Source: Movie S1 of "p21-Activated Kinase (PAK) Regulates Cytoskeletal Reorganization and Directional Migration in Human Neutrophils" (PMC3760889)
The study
The authors purify neutrophils from the blood of healthy donors and use drugs against PAK, Rac, PI3K and ROCK to test what these proteins do in the cytoskeleton, adhesion and movement of cells exposed to the bacterial peptide fMLP, a chemoattractant.

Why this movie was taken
It is the control for the chemotaxis assay. The file's caption is empty; the text cites it for neutrophils without an active inhibitor, and the matching figure gives the treatment as vehicle (0.1% DMSO). Cells adhere to a fibronectin-coated coverslip inverted onto an Insall chamber, and fMLP (10 nM) is added to the outer well to form a gradient. The gradient's direction in the frame is not stated. Single panel, differential interference contrast (DIC), 40×, no fluorescent marker; grey levels show cell relief, not a molecule. Images were taken every 10 s; the printed clock appears to read hours:minutes:seconds. Scale bar 10 µm.

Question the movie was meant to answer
What do the shape and position of control neutrophils do over time in an fMLP gradient, and does any movement have a common direction?

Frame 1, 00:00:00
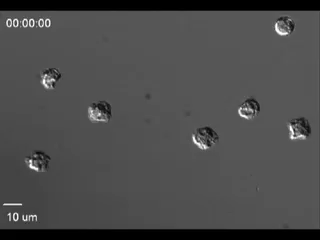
These seven human neutrophils are not yet clearly polarised: they sit apart as compact bodies about 10-13 µm across, and none has an obvious broad leading lamella or a drawn-out tail. Most do have uneven, angular or ruffled margins, so their cortical actin is probably already active, whether from adhering to fibronectin or from the first fMLP to arrive. The cell near the upper edge is rounder and smoother, and may be less activated or less firmly spread. The bright and dark sides are DIC shading and do not mark a front and back.

Neutrophils hunt bacteria by sensing formyl peptides. From other work, fMLP binds a Gi-coupled receptor, and PI3K and Rac then promote branched actin assembly at the front, while RhoA, ROCK and myosin II contract the rear. Integrins grip the fibronectin, and cycles of attachment and release turn protrusion into crawling. PAK, a kinase activated by Rac and Cdc42, is the suspected link between these signals and the cytoskeleton.

With only vehicle present, that machinery should be intact, so this movie sets the baseline for the inhibitors. One frame cannot show motion or the gradient's direction; a shared heading would have to emerge from the cells' later paths.

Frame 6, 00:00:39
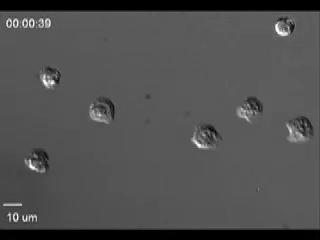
Several neutrophils begin to spread and protrude within these 39 s, but none has clearly crawled. The clearest change is in the cell in the left-centre of the group: from about 19 s it pushes out a thin, smooth lamella on the side facing the round upper cell, advancing roughly 2 µm while its opposite edge barely shifts. Its ruffled relief flattens into curved ridges, suggesting that the cell body is thinning as the margin extends. Branched actin assembly beneath the membrane, probably Rac-driven, could produce such an advance.

The three cells on the right also widen. One gains a small point opposite its advancing side, perhaps a contracting or still-adherent rear. Their near-simultaneous onset fits arriving fMLP, though continued spreading on fibronectin could look the same.

The two leftmost cells change shape only slightly and the upper cell stays round, so responsiveness differs between cells. Some protrusions face a similar way, but other edges expand too, so this is not yet evidence of chemotaxis.

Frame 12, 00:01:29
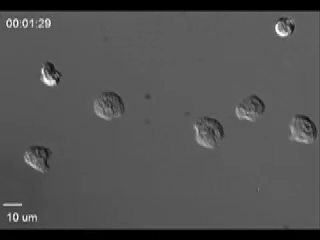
At least one neutrophil now begins to crawl rather than only spread. The left-centre cell's front advances steadily by about 5 µm, but its rear edge starts to follow only after about 59 s, covering roughly half that distance. The cell has therefore moved and also widened to about 16 µm. Protrusion, probably driven by branched actin, seems to come first, with adhesion release and myosin II contraction catching up at the back. Its angular rear corner rounds off.

On the right, the lowest cell shifts by 2-3 µm and the edgemost cell by less, while the third mainly spreads and loses its small point, making that point a transient feature rather than a tail.

The two leftmost cells now respond: the upper one extends a lobe while staying tall, and the lower one flattens with a concave margin. The round cell remains inert. The moving cells share a rough heading toward the round cell's side of the field, suggestive of chemotaxis, but these displacements are still too short to establish it.

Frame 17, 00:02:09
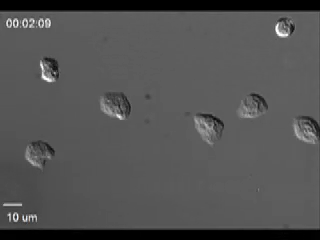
Two neutrophils now polarise visibly, each with a broad front and a tapered rear. In the lowest right-hand cell, the back narrows to a point mainly from about 1:49 to 1:59, while its wide opposite margin advances about 2 µm. The lower-left cell extends its front by about 3 µm and draws its trailing end into a thin spike, so its earlier concave margin probably marked the start of this narrowing. RhoA-ROCK-myosin II contraction could shape such tails while adhesions hold their tips.

The left-centre cell no longer widens: its front and rear both travel about 3.5 µm, roughly 5 µm/min, so detachment now keeps pace with protrusion. It crawls without a pointed tail.

The upper-left cell loses its side lobe and shifts about 2 µm toward the upper edge, as though competing protrusions are being resolved. The other two right-hand cells advance slightly, and the round cell stays inert.

Headings range from upward to rightward, with no cell opposing them. This fits a common bias, but the spread makes the shared heading noted earlier looser than it seemed.

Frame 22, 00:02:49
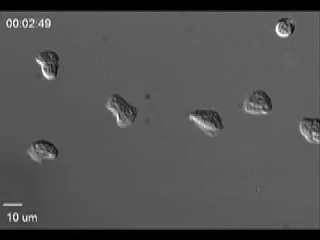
Two neutrophils now complete the rear half of the crawling cycle. The lowest right-hand cell pulls in its pointed tail by about 5 µm, mostly by 2:29, and the lower-left cell's spike shortens by about 4 µm; both become broad and short from front to back. Myosin II contraction with integrin release probably drives this. The right-hand cell also extends a pointed corner about 3 µm sideways, while its front gains only about 2 µm.

The upper-left cell finally polarises: its front fans out and advances about 3.5 µm upward, while its narrow rear follows by only about 1 µm.

The left-centre cell stretches into two lobes joined by a waist. The lower lobe grows as the cell moves right and downward, perhaps because two fronts compete or the cell is turning.

The other two right-hand cells shift roughly 3 µm, mainly rightward, and the round cell stays inert. A rightward bias persists in most moving cells, but the left-centre cell's downward turn and the upper-left cell's upward path weaken the case for one shared heading.

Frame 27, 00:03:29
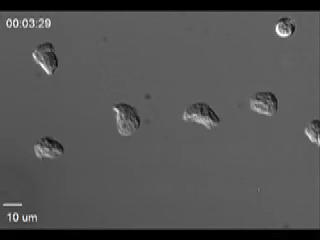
The left-centre neutrophil resolves its two lobes into one front and one rear. Its upper lobe narrows by 3:09 and is drawn in by about 5 µm, leaving a short hooked tail, while its lower lobe broadens and advances about 4 µm. The downward turn is therefore a real repolarisation: probably, Rac-driven actin assembly persists in the lower lobe while myosin II contraction and adhesion release empty the other.

The upper-left cell strengthens its polarity. A thin sheet spreads about 4 µm ahead of a ridge marking the thicker body, and the tapered rear now follows by about 3 µm, so retraction is catching up. The lowest right-hand cell becomes a crescent, its arched front moving about 4 µm upward and somewhat left over a concave rear.

The lower-left cell and the other two right-hand cells move about 3-4 µm, mainly rightward; the round cell stays inert. Motility is robust, but with cells now heading up, right, down-right and up-left, this interval further weakens the case for a shared direction.

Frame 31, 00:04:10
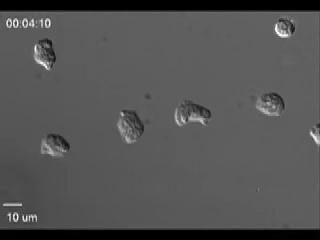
The lowest right-hand neutrophil turns its crawl largely leftward, opposing its neighbours. The left arm of its crescent broadens into a lobe, mostly by 3:59, while both ends shift about 5 µm left and its rear hollow deepens. Probably actin assembly is favoured at that end while myosin II contraction draws in the other. With upward, rightward and downward headings persisting elsewhere, a common direction now looks unlikely over this interval.

The left-centre cell keeps its repolarised heading, front and rear each advancing about 4 µm downward. Its hooked tail shrinks to a blunt corner as the adjacent flank spreads outward, so the hook was a remnant of the lost lobe.

The lower-left cell moves about 3-4 µm rightward with its thick body ahead of a thin, square-cornered rear, perhaps membrane still held by adhesions. The upper-left cell slows to about 2 µm, its frontal sheet narrowing into a ruffled lobe. The other two right-hand cells continue rightward by about 3-4 µm, the edgemost partly leaving view; the round cell stays inert.

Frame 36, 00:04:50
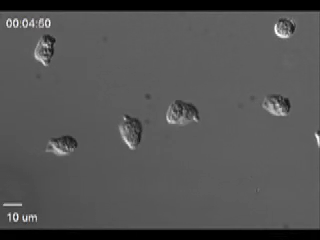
The crescent-shaped neutrophil finishes converting to leftward crawling. Its left lobe advances about 5 µm while its right arm is drawn in about 6 µm and shrinks to a short tail, and a thin margin spreads across the former rear hollow. Actin assembly probably now dominates in the left lobe, with myosin II contraction and adhesion release collapsing the other arm. The leftward heading has now held through two successive intervals, so it is a real repolarisation rather than a brief probe.

The lower-left cell's front advances about 4 µm, but its thin rear follows by only 2-3 µm and tapers from a square sheet to a point by 4:50. This lag supports the idea that adhesions were holding it back. The left-centre cell continues downward about 3 µm, narrowing to a pointed front with a small rear knob; its broad protrusion has become focused or is weakening.

The upper-left cell climbs about 2 µm, its front and tail moving together. The right-hand cell moves about 3-4 µm rightward, the edgemost cell nearly leaves view, and the round cell stays inert. Headings remain divergent, with no shared direction evident.

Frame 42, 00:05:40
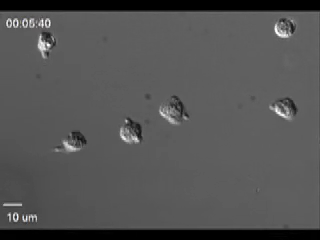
The left-centre neutrophil stalls: its pointed front withdraws about 3 µm, mainly after 5:00, while its rear knob follows downward by only 1-2 µm, and the body becomes compact. The earlier narrowing therefore marked a weakening protrusion. Actin assembly there has probably fallen behind cortical contraction; a small bulge at its lower right by 5:40 may be a new front.

The lower-left cell advances about 5 µm rightward and slightly upward. Its forked rear merges into one thin tail, trailing a rounded body and following by about 3-4 µm. Contraction probably gathers the rear while a few adhesions still hold the tip. The upper-left cell also rounds up, its tail shrinking to a stalk that rises about 4 µm while its front gains only 1-2 µm.

The former crescent keeps going left by about 4 µm, but its upper corner also rises by about 2-3 µm, so a second protrusion is growing across its heading. Its tail shortens to a small knob that follows by about 6 µm. The right-hand cell moves about 4 µm right and 2 µm down with a tapered rear. The edgemost cell leaves view and the round cell stays inert. Opposing headings persist, so polarity endures in individual cells without a common direction.

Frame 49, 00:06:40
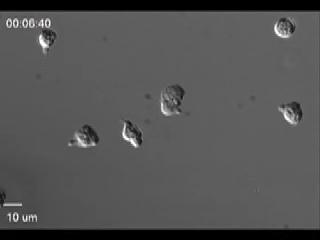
The former crescent neutrophil gives up its leftward crawl and turns upward. From 5:50 its rising upper corner broadens into a rounded front that advances about 6 µm, and the lower edge follows by about 4 µm. Its tail shortens further but survives as a knob at the lower right, so the cell swings its front while keeping the same rear. Actin assembly has probably shifted to that corner while contraction clears the rest of the old rear.

The left-centre cell's bulge becomes a narrow lobe by 6:00, reaching about 3 µm down and right. The body then thins to a spindle while its rear tip barely moves, and a fine thread appears there, suggesting contraction against a persistent adhesion.

The lower-left cell moves about 7 µm rightward and 3 µm upward, and its tail tip catches up by about 8 µm and shortens to a knob, consistent with adhesion release. The right-hand cell goes about 4 µm right and 2 µm down, the upper-left cell creeps upward, and the round cell stays inert. A new cell enters at the left edge.

No tracked cell now heads left, but headings still span upward to down-right: at most a loose bias.

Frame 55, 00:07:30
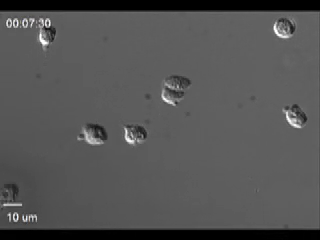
The left-centre neutrophil turns its narrow, down-right lobe into a broad rightward front. The lobe's lower end retracts by 7:00, then the right flank rounds out about 3 µm beyond its former edge. The rear corner of the body is drawn in by about 2-3 µm, yet the fine thread behind it still ends within about 2 µm of the same spot. The rear is therefore probably being stretched away from an adhesion that still holds. The down-right lobe was a brief probe.

The former crescent climbs about 5 µm, its front fanning out and leaning right while its rear and knob keep pace. From about 7:00 a transverse furrow separates front from body, perhaps where the actin-rich lamella meets the thicker body or where the cortex constricts.

The lower-left cell glides about 5 µm rightward, its tail knob following equally: protrusion and release are balanced. The newly entered cell advances about 7 µm right and somewhat upward. The right-hand cell continues right and downward by about 2-3 µm, the upper-left cell creeps upward about 2 µm, and the round cell stays inert.

Five of the six moving cells now have a rightward component, strengthening the loose bias, though with the gradient's direction unstated this cannot be called chemotaxis.

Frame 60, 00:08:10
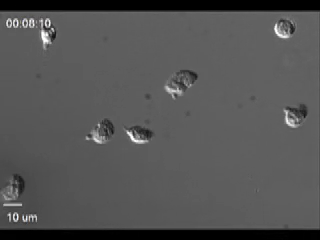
Several neutrophils now steer their fronts toward the upper right, mostly by reshaping an existing front. The lower-left cell raises a new lobe on its upper flank from 7:50 and advances about 4 µm right and 1-3 µm up, its tail knob keeping pace. The former crescent's front moves about 5 µm up and right while its knob stays at the rear. Its furrow tilts with the turn and grows fainter, and the flanks show almost no indentation by 8:10, so a boundary between spreading front and thicker body fits better than a constriction. The newcomer advances about 6 µm, mainly upward.

The right-hand cell stalls, then bulges at its upper right by 8:10, probably because actin assembly has shifted there from its down-right front.

The left-centre cell extends about 3 µm rightward while its body thins and its upper rear corner is drawn into a spike, whose tip stays in place. That supports a lasting rear adhesion.

The upper-left cell barely moves and the round cell stays inert. The headings are converging, which strengthens the bias, but the unstated gradient direction and the short interval still leave chemotaxis unproven.

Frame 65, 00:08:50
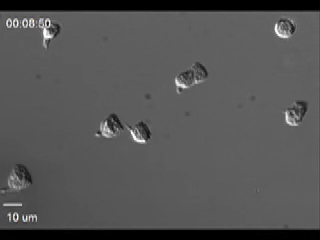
All six moving neutrophils now protrude upward, rightward or both, so the shared bias strengthens. The newcomer's front advances about 5 µm up and 4 µm right, leaving a thin tether behind it, probably membrane held by a lingering adhesion. The lower-left cell moves about 5 µm right and 2-3 µm up, its tail knob keeping pace.

The left-centre cell steers by replacing its front: its rightward tip withdraws 1-2 µm, mostly after 8:30, while its upper flank extends about 3 µm. Its rear spike shifts little, so that adhesion still seems to hold.

The former crescent advances about 5-6 µm, and the furrow between front and body sharpens into a shallow waist, only 1-2 µm deep at either flank. Thin lamella meeting thicker body could give this shape, as could a mild cortical constriction or the front beginning to bend upward.

The upper-left cell pushes a new lobe about 2 µm up and right from a fixed tail. The right-hand cell enlarges its new upper lobe, and its side spike shrinks. The round cell stays inert. This convergence fits chemotaxis, but only the gradient's direction could confirm it.

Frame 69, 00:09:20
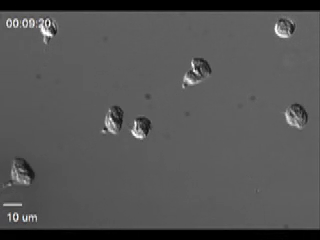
The rear of the left-centre neutrophil finally lets go. From about 9:00 its spike leaves the spot where its tip had stayed within about 2 µm for over two minutes, and it shortens to a stub by 9:20, while the body shifts 2-3 µm upward. Sustained contraction has probably overcome the adhesion. The newcomer climbs about 3-4 µm as its tether becomes shorter and beaded.

In the former crescent, the front lobe enlarges while the rear body shrinks and its knob follows by about 3 µm. The waist is now a one-sided notch, about 2 µm deep on the upper left, with the opposite flank nearly smooth. The notch stays put over the substrate while the cell moves past it, so it is more probably the inside of a bend, where the body follows a front swinging upward, than a contractile ring.

The lower-left cell turns from rightward to upward: its top rises about 4 µm and its right corner withdraws. That corner had nearly touched the neighbour's spike, so contact might have influenced the turn.

The right-hand cell loses its upper lobe by 9:10, then bulges down-right; the upper-left cell's rightward lobe also recedes as its tail shortens. Those two lobes were brief probes: four cells favour upward movement, but agreement is incomplete. The round cell stays inert.

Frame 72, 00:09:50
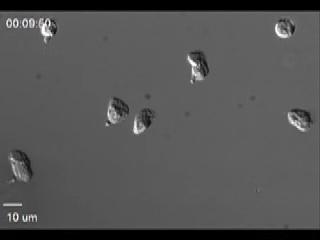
Four neutrophils now crawl upward with fairly well-matched fronts and rears. The left-centre cell is freest: its front climbs about 4-5 µm and its rear about 3 µm, the old spike disappears, and a new blunt tail tapers opposite the front. Losing that anchor probably lets myosin II contraction organise a single rear.

The lower-left cell rises about 5 µm, knob following. By 9:40 it grows a lobe on the flank facing its neighbour, which broadens by 9:50, yet the body drifts only 1-2 µm that way. The lobe weakens my idea that contact turned the cell away, but it has not redirected the crawl.

The former crescent swings from up-right to upward and slightly left, its front advancing about 4 µm and its knob following by about 5 µm. Its left notch hardly moves over the substrate while the right flank is smooth, as expected if the body is rounding the inside of a turn.

The newcomer elongates upward about 4 µm as its tether shortens. The right-hand cell withdraws its top and advances 2-3 µm rightward and down, still dissenting; the upper-left and round cells barely change. The upward bias persists, without unanimity.

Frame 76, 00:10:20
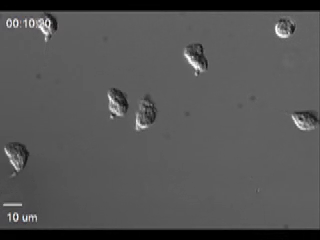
Five neutrophils now extend upward, several with rears that keep pace. The newcomer best shows polarity: its rear body edge rises about 5 µm and tapers from a blunt end to a wedge below a broad front, which advances about 4 µm up and 2 µm left. Myosin II contraction probably gathers the rear toward its tether, whose tip also follows.

The left-centre cell widens and extends about 5 µm, mostly after 10:00, while its rear moves only 2 µm, leaving a thin corner that may still adhere. The lower-left cell climbs about 4 µm and narrows as its neighbour-facing lobe recedes, so that lobe was a probe that lost to the upward front.

The former crescent rises about 4 µm, leaning left. Its left notch smooths as the rear knob draws level with it, so the body has probably rounded the turn; an indentation starting on the right flank suggests the next bend.

The upper-left cell revives, stretching about 3-4 µm upward from a held tail. The right-hand cell still crawls rightward from a pointed rear; the round cell stays inert. The upward bias strengthens, but the gradient's direction remains unknown.

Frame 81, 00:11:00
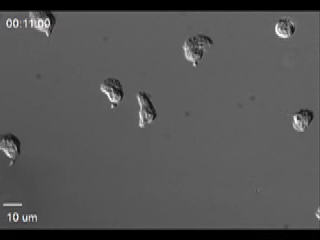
Upward crawling continues in four neutrophils while their fronts steer sideways, so upward is the component they share. The newcomer climbs about 5 µm and swings 4-5 µm left, its tether following closely. The lower-left cell advances 5 µm up and broadens its front leftward over a newly concave flank, knob keeping pace. The upper-left cell releases its held tail, which rises about 3 µm as its front widens.

The former crescent's front and knob also rise 4-5 µm, but from 10:30 the front extends a hooked lobe rightward around the old indentation. Actin assembly is probably spreading laterally there, leaving the notch as a gap between lobe and body rather than a constriction.

The left-centre cell pushes its front up another 3-4 µm by 10:40, bending left, then stalls. The body thins while the front stops and the rear gains under 2 µm in all, perhaps contraction outrunning protrusion. The right-hand cell withdraws its rightward front by about 3 µm and compacts, with a bulge at its upper right, so the main dissenter has lost its heading. The round cell stays inert, and another cell edges in at the lower right.

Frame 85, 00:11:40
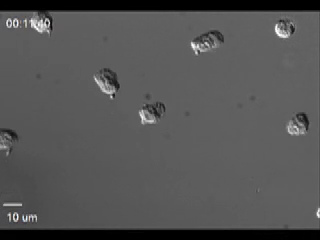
Two neutrophils turn right by building new fronts on their flanks, while the left side of the group keeps climbing. In the former crescent, the hooked lobe becomes the new front: it rounds and thickens by 11:10, the gap beneath it fills, and it advances about 6 µm right and 2 µm up. The body straightens behind it and the knob rises about 6 µm, supporting lateral protrusion over a constriction.

The left-centre cell retracts its narrow upper end by about 5 µm, mostly from 11:10 to 11:30, while its right flank bulges about 5 µm; its rear follows by only about 2 µm. Contraction probably collapses the failing front as actin assembly shifts to the flank.

The lower-left cell climbs about 5 µm and leans left, its concave flank filling and knob keeping pace. The newcomer's tether also rises about 5 µm as it leaves view. The right-hand cell loses its side spike and drifts 2-3 µm left and down, despite its upper-right bulge. The upper-left cell shifts little, and the round cell stays inert. The upward bias persists but is weaker.

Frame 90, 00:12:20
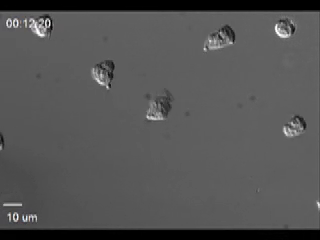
The left-centre neutrophil makes its flank protrusion the leading edge and crawls up and right. At first a neck separates its rounded lobe from the body; from about 12:00 the lobe broadens, the neck fills, and a thin sheet reaches about 7 µm upward, while the straight rear edge follows by only 2-3 µm. Actin assembly probably leads, with cytoplasm flowing in before contraction and adhesion release catch up.

The former crescent keeps its new heading, its front gaining about 6 µm right and 3 µm up with the knob close behind. The lower-left cell's front splits into two corners by 12:00; the left one recedes and the right becomes a rounded lobe, suggesting competing protrusions, while its knob rises about 5 µm.

The newcomer exits leftward by roughly 8 µm. The right-hand cell drifts about 2 µm left and down while its upper-right bulge rounds off, so that bulge did not become a front. The upper-left cell slips slightly downward, and the round cell stays inert. The upward bias now rests mainly on three cells, so a common direction remains unproven.

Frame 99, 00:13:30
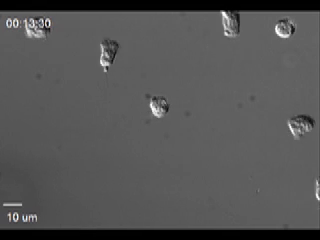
The left-centre neutrophil abandons its new front and rounds up. Its upper sheet edges forward until about 12:50, narrows to a spike by 13:00 and is gone by 13:20, when the rear ledge also draws in, leaving a compact body about 10-11 µm across. Probably actin assembly failed at the front while cortical contraction and adhesion release gathered both ends.

The lower-left cell climbs steadily, front rising about 11 µm and knob about 9 µm. Fine threads trail behind it, probably retraction fibres: membrane still attached where adhesions have not released. The former crescent swings from rightward to upward and elongates until its front passes out of view. Its knob follows about 12 µm right and 7 µm up, coming round beneath the new front, so the cell again turns its front without making a new rear.

The right-hand cell repolarises: from about 12:40 a new protrusion rises on its right flank, below the faded bulge, and fans about 5 µm rightward over a tapering base. The upper-left cell widens leftward and loses its tail; the round cell stays inert. The lower-right newcomer also moves about 7 µm upward. The strongest crawlers therefore share an upward component, but chemotaxis remains unproven.

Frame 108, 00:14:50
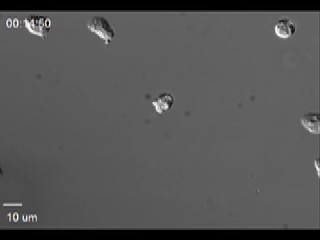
The most persistent crawlers keep climbing, with rears that match or outpace their fronts. The lower-left neutrophil fans into a broad front over a tapered rear by 13:50, then shortens: its front rises about 12 µm and its knob about 15 µm, while its trailing threads fade, probably as the fibres release. By 14:40 its front swings up-left with the knob still behind, so it steers without rebuilding its polarity. The former crescent gathers its blunt rear into a point ending in its old knob and climbs out of view. The lower-right newcomer also rises about 12 µm.

The left-centre cell tries again: from 14:00 a narrow lobe grows about 4 µm up and right, then rounds back by 14:50 for a net gain of only about 2-3 µm. Rear spikes and a fine thread suggest adhesions hold it against contraction.

The right-hand cell crawls about 7 µm rightward, its base drawn in. The upper-left cell regains a small lower-right tail but travels little, and the round cell stays inert. One more cell only grazes the left edge. Upward movement dominates without being universal.

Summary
Neutrophils crawl by coupling protrusion at the front, probably driven by branched actin, to contraction and adhesion release at the rear. All seven begin compact and unpolarised (0:00). Several spread by 0:39, four enlarging their footprints by about a third to a half by 1:29, when the left-centre cell crawls first, its front leading its rear. By 2:09-3:29 six cells have moved and most have shown fronts and tapered or indented rears. Fronts stay changeable: the left-centre cell chooses between two lobes (2:49-3:29), and the crescent cell goes left (4:10-5:40), then upward (6:40), bending as it turns (8:50-10:20). From 8:10 upward movement becomes common, though individual cells still turn or stall. The lower-left cell is most effective, averaging nearly 7 µm/min and ending about 79 µm from its start, while the left-centre cell averages about 4 µm/min, keeps replacing its front and ends compact. The round cell stays within about 1 µm and never protrudes. DIC shows the shapes and movement; the roles of Rac, PI3K, ROCK, myosin II and PAK come from other work or inference.

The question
Partly. The shape answer is clear: control neutrophils go from compact (0:00) to polarised and motile (3:29, 10:20), with fronts that are repeatedly rebuilt. Direction is less clear. Headings diverge early, including leftward crawling at 4:10-5:40. By 14:50 the lower-left cell has gained about 71 µm upward and 34 µm rightward, and the upper-left about 28 µm upward; the former crescent gained about 64 µm upward and 12 µm rightward before leaving view. Two late arrivals also climb, by at least 20 µm each. The left-centre and right-hand cells each moved about 34 µm, mainly rightward, and the edgemost cell left rightward. Net paths thus favour upward to rightward, which fits chemotaxis. Few cells, early exits and an unstated gradient direction prevent proof, and nothing here tests PAK.

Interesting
1. The two farthest travellers each keep one rear knob while the front swings: the lower-left cell from about 6:10 to 14:50, the former crescent from about 5:40 until it leaves at about 14:20. The left-centre cell rebuilds both ends and gains little. A stable contractile rear may let a cell steer without losing speed. In HL-60 cells a strongly polarised rear resists new receptor signals through myosin II (PMC8595366). The contrast is clear, but it rests on three cells and the cause is a guess. Rear lifetime could be tracked against speed and persistence in many cells, with mild ROCK inhibition and a RhoA or myosin reporter in HL-60 cells.

2. The round upper cell stays inert for 14:50 beside motile neighbours. It could be unprimed, low in receptor, poorly spread or dying. The lack of movement is certain, the reason unknown. Viability dye, calcium imaging and receptor staining after the movie would separate these.

3. The crescent cell forms a transverse furrow (7:00-8:10), then a shallow waist and a one-sided notch (8:40-9:50). The notch stays put over the substrate for about a minute while the body passes it, so it is probably the inside of a turn; the earlier furrow may be the lamella-body boundary. Confidence in a constricting ring is low. Live actin and myosin imaging with 3D shape would decide.

